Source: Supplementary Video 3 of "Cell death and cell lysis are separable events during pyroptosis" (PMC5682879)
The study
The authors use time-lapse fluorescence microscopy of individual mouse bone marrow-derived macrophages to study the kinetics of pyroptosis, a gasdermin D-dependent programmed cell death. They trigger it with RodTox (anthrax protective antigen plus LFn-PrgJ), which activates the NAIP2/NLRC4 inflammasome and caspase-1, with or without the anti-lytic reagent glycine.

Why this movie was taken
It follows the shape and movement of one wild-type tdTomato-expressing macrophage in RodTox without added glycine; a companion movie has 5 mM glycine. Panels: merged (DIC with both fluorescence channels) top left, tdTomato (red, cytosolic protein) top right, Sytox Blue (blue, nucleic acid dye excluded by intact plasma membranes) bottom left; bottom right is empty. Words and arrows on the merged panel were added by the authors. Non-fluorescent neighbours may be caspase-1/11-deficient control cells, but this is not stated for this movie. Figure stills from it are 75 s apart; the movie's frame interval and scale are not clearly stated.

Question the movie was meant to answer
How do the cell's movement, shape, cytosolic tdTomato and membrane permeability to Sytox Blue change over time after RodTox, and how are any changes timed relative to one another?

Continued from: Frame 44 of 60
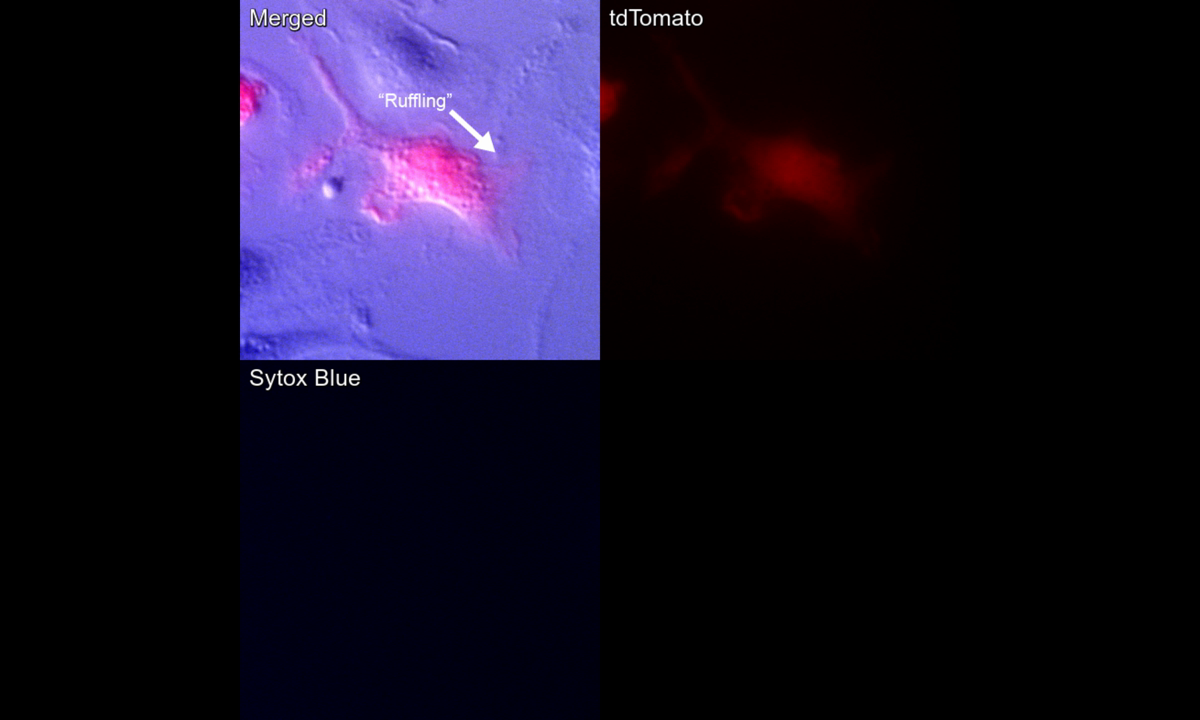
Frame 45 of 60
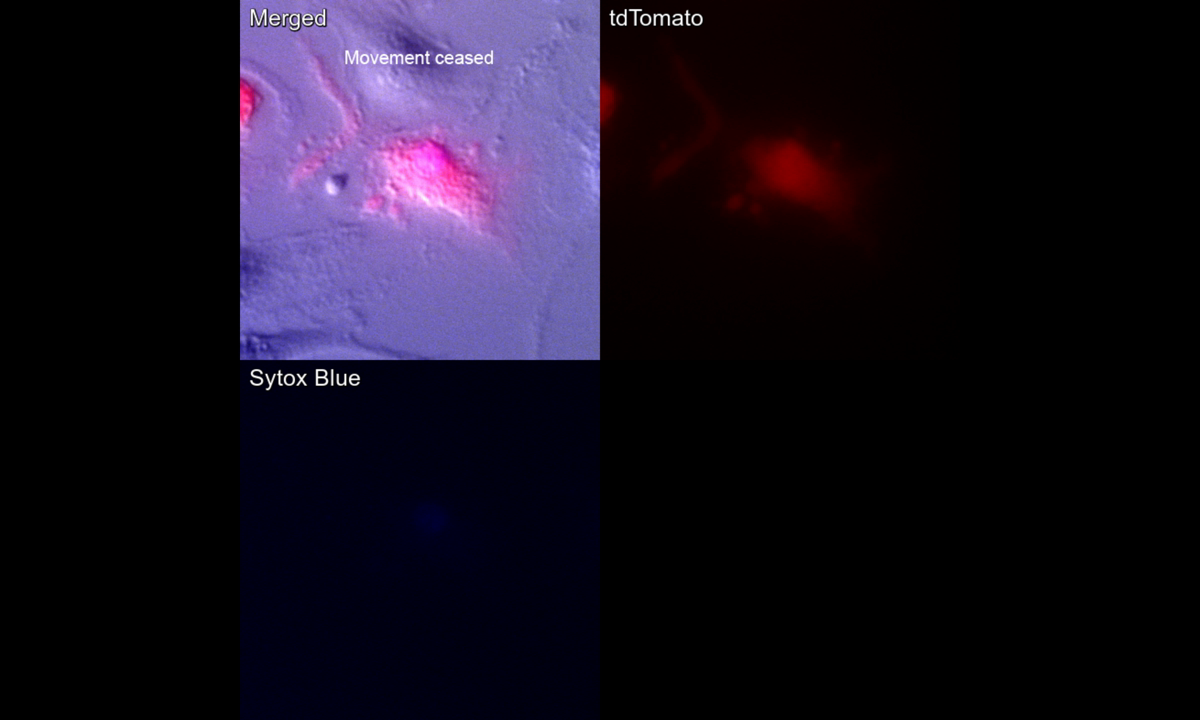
The macrophage's plasma membrane has now become permeable: Sytox Blue faintly labels the nucleus for the first time, just as the authors mark "Movement ceased". Gasdermin D pores are the likely route. Ion flux through them, with calcium entry and ATP loss, could stop actin turnover, though one frame cannot itself prove arrest. Dye entry and the end of ruffling fall in the same interval, so their order is unresolved.

The cup-like fold has broken into small, rounded, tdTomato-filled lobes, and beads appear along the side branch and upper margin. Cortical actin is probably detaching or collapsing, letting membrane round up locally. The neighbour-facing arm and its branch keep tdTomato, but their link to the body has thinned almost to nothing.

The body retains strong tdTomato, so the cell admits a small dye without yet visibly losing large cytosolic protein. This favours pores over wholesale rupture. The merged background's altered tint probably reflects display rescaling.

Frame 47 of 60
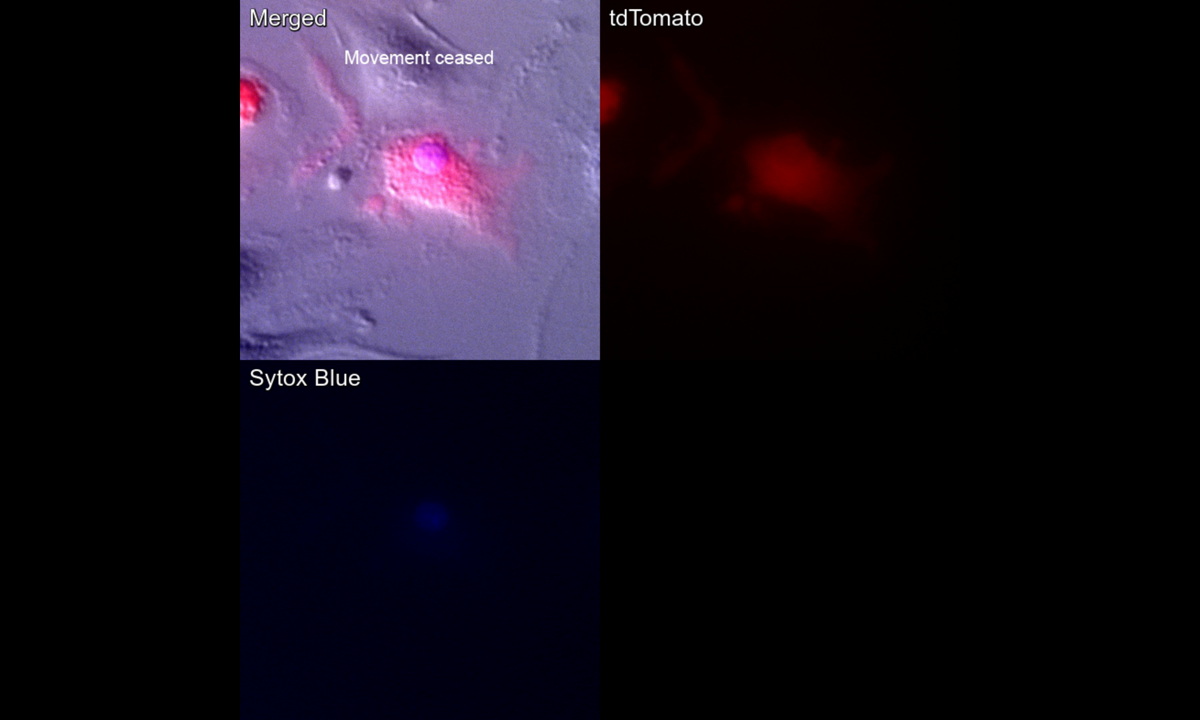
The macrophage stays permeable and no longer rebuilds its edges, which supports arrest. Its tail, side points and lower lobes hold their positions without a new sheet or fold, whereas earlier the edges were remade over similar intervals. Sytox Blue brightens fast and then slows: total nuclear signal rises by more than half in the first interval and only about a tenth in the next, so dye binding to accessible DNA is probably nearing saturation. The dye also faintly labels the cell body, lower lobes and arm, probably on RNA, so it has reached most of the cell. Pores through gasdermin D would allow this, though it cannot exclude a small tear. The nucleus becomes a clear round disc and begins to shrink.

The body edge becomes smoother and fuller beside the nucleus, probably from early water entry with a weakened cortex; passive settling could look similar. The neighbour-facing arm and its branch become more beaded, and the branch loses over a quarter of its tdTomato. The arm, lower lobes and body lose less, while the tdTomato-positive neighbour stays bright. Since the cell's total falls by about a tenth, this is probably the first protein leakage, though flattening or a focus shift remains possible. About nine-tenths of the tdTomato is still retained, so dye entry clearly precedes any bulk protein loss.

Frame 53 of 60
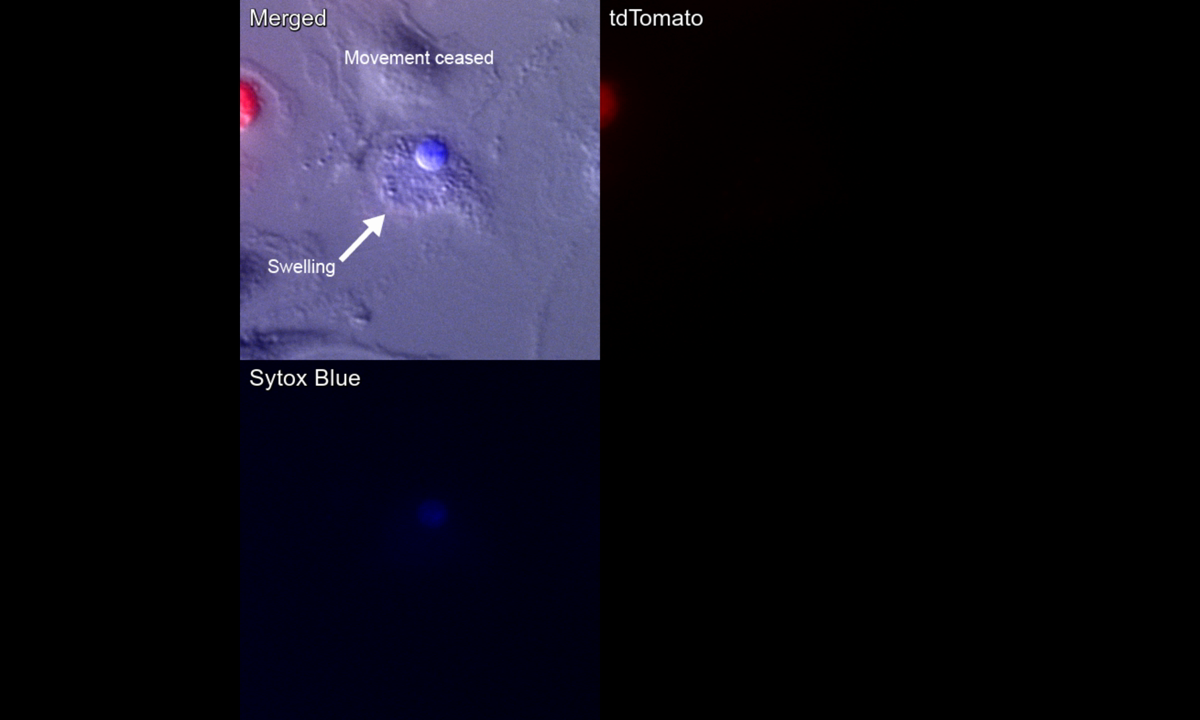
The macrophage has lysed: its cytosolic protein has escaped, leaving a permeable, granular remnant around a shrinking nucleus. tdTomato falls across the whole cell at once. The arm and its branch run slightly ahead, while the lower lobes, tail and body fall together; the thin parts disappear first partly because they started dim. The cell's total is more than halved within two frames and about 95% lost by this one. The neighbour keeps most of its signal, so bleaching or focus loss is unlikely. Swelling could dilute tdTomato but not remove it.

The authors mark "Swelling" as this loss gets under way. The body becomes rounder but its footprint barely widens, so any gain may be mostly in height; water probably follows ions through gasdermin D pores. The graded loss without visible bursting suggests small tears or enlarged openings; slow passage through the pores themselves is also possible. In other work, NINJ1 drives such rupture and glycine blocks its clustering (PMC9754625).

The neighbour-facing arm is reduced to scattered beads, while the body stays attached, probably held by adhesions and residual cytoskeleton. The nucleus stays round and unfragmented but its outline loses about a fifth of its area. Its total Sytox Blue signal is flat, so its brighter look reflects condensation, not more dye. In other work on pyroptotic macrophages, nuclei also round up and condense around the time of membrane failure (PMC6294780).

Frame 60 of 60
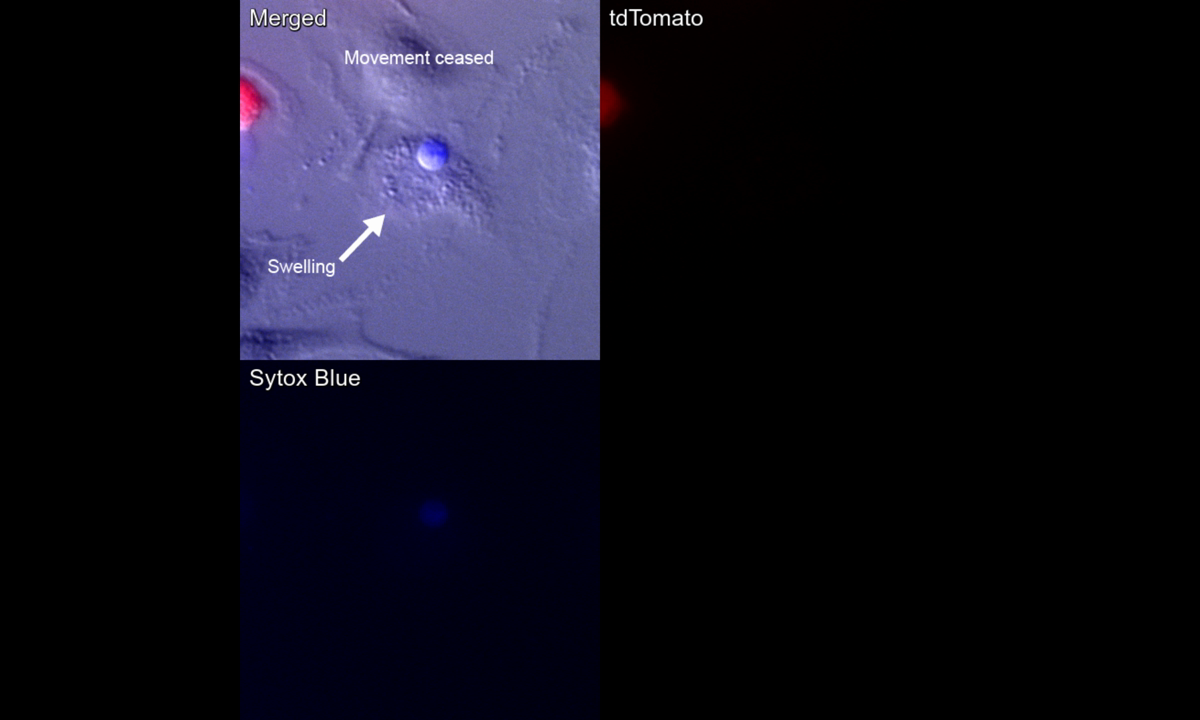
The macrophage is now an inert, permeable remnant: it neither reseals nor moves, and tdTomato stays near zero. Its granular body, probably organelles held by residual cytoskeleton and adhesions, keeps its footprint but looks flatter and sparser, so the swelling does not continue outward. The nucleus goes on condensing but slows, losing about another tenth of its outline area, so that it now covers roughly a third less than when dye first entered. It shows no visible fragmentation. Its total Sytox Blue signal slips slightly, while the faint cytoplasmic haze fades further. That haze may have been dye on RNA that is now escaping or being degraded, though flattening could also weaken it.

Unlabelled neighbours still extend and withdraw thin edges, so the arrest belongs to this cell rather than to failing culture conditions. Over the last three frames, a faint patch of Sytox Blue appears at the edge of view beside the tdTomato-positive neighbour. It lies just outside that cell's labelled body, so it may be the nucleus of another cell becoming permeable, or of a hidden part of this one; too little is in view to tell.

In this cell, ruffling persists until dye entry is detected; arrest coincides with it within the sampling, and most tdTomato escapes later, as swelling is marked. The order fits small pores before lysis, but gasdermin D itself was not imaged.

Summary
RodTox delivers PrgJ to the cytosol. From other work, NAIP2/NLRC4 then activates caspase-1, which cleaves gasdermin D to form plasma membrane pores; none of these molecules is imaged here. The frame interval is not stated, so times are frame numbers.

From frame 1 to 44 the macrophage stays sealed. It extends, folds and withdraws lamellae at both ends without travelling, moving tdTomato-filled cytoplasm between its arms and body, which implies working actin and ATP supply. At frame 45 Sytox Blue first labels the nucleus, remodelling stops, and folds give way to rounded lobes and beads. By frame 47 total nuclear dye has reached its plateau and the edges are no longer rebuilt, while about nine-tenths of the tdTomato remains. Between frames 47 and 53 tdTomato drains from the whole cell almost together, slightly sooner from the thin arm, as the authors mark swelling. The nucleus condenses meanwhile, losing about a third of its outline area between frames 45 and 60. By frame 60 a still, attached, granular remnant surrounds it. Small gasdermin D pores followed by larger membrane failure would probably explain this order.

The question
The movie answers partly. The order of dye entry and protein loss is clear: Sytox Blue enters at frame 45, most tdTomato is still present at 47, over half is gone by 49, and about 95% by 53. Movement continues through frame 44 and stops at about 45, so arrest and dye entry coincide within the sampling and neither can be placed first. Shape changes from shifting lamellae to collapsed, beaded edges at 45, then to a granular remnant. Swelling is weakly supported, because the body rounds but its footprint barely widens and height is not measured. In the companion glycine movie, dye entry and arrest again coincide to within about a frame, but the cell then balloons and its tdTomato fades slowly, with about a third of its brightness left 39 frames later. Glycine thus separates rapid protein loss from dye entry and arrest. These are single cells without an untreated control, and dye entry does not identify gasdermin D as the route.

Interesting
1. The macrophage makes a cup-like fold at frame 44, then collapses by 45. Motility may fail abruptly through calcium entry or ATP loss rather than decline gradually. In other work on NLRC4-triggered macrophages, calcium rose 6-9 minutes before a small dye entered (PMC6294780), so ion flux may begin while this cell still ruffles. I am fairly confident of the abruptness, not of the cause. Faster imaging with calcium, ATP and F-actin reporters, in wild-type and gasdermin D-deficient cells, would test it.

2. The thin arm and its branch lose tdTomato only slightly ahead of the body, although their link to it has thinned. Faint Sytox Blue in the arm suggests that its own membrane is permeable, so openings may form over the whole surface rather than at one site. Small volume could explain the lead. I am moderately confident. Photobleaching the arm would test continuity, volumetric imaging would correct for thickness, and NINJ1-deficient cells would test rupture.

3. The nucleus shrinks while its total dye signal holds nearly steady, so it condenses rather than merely filling with dye. Loss of soluble nuclear protein or chromatin collapse in changed ion conditions could cause this. I am confident of the shrinkage, not of the cause. A permeant DNA dye, which would show nuclear size before frame 45, with a nuclear protein reporter and glycine would test it.

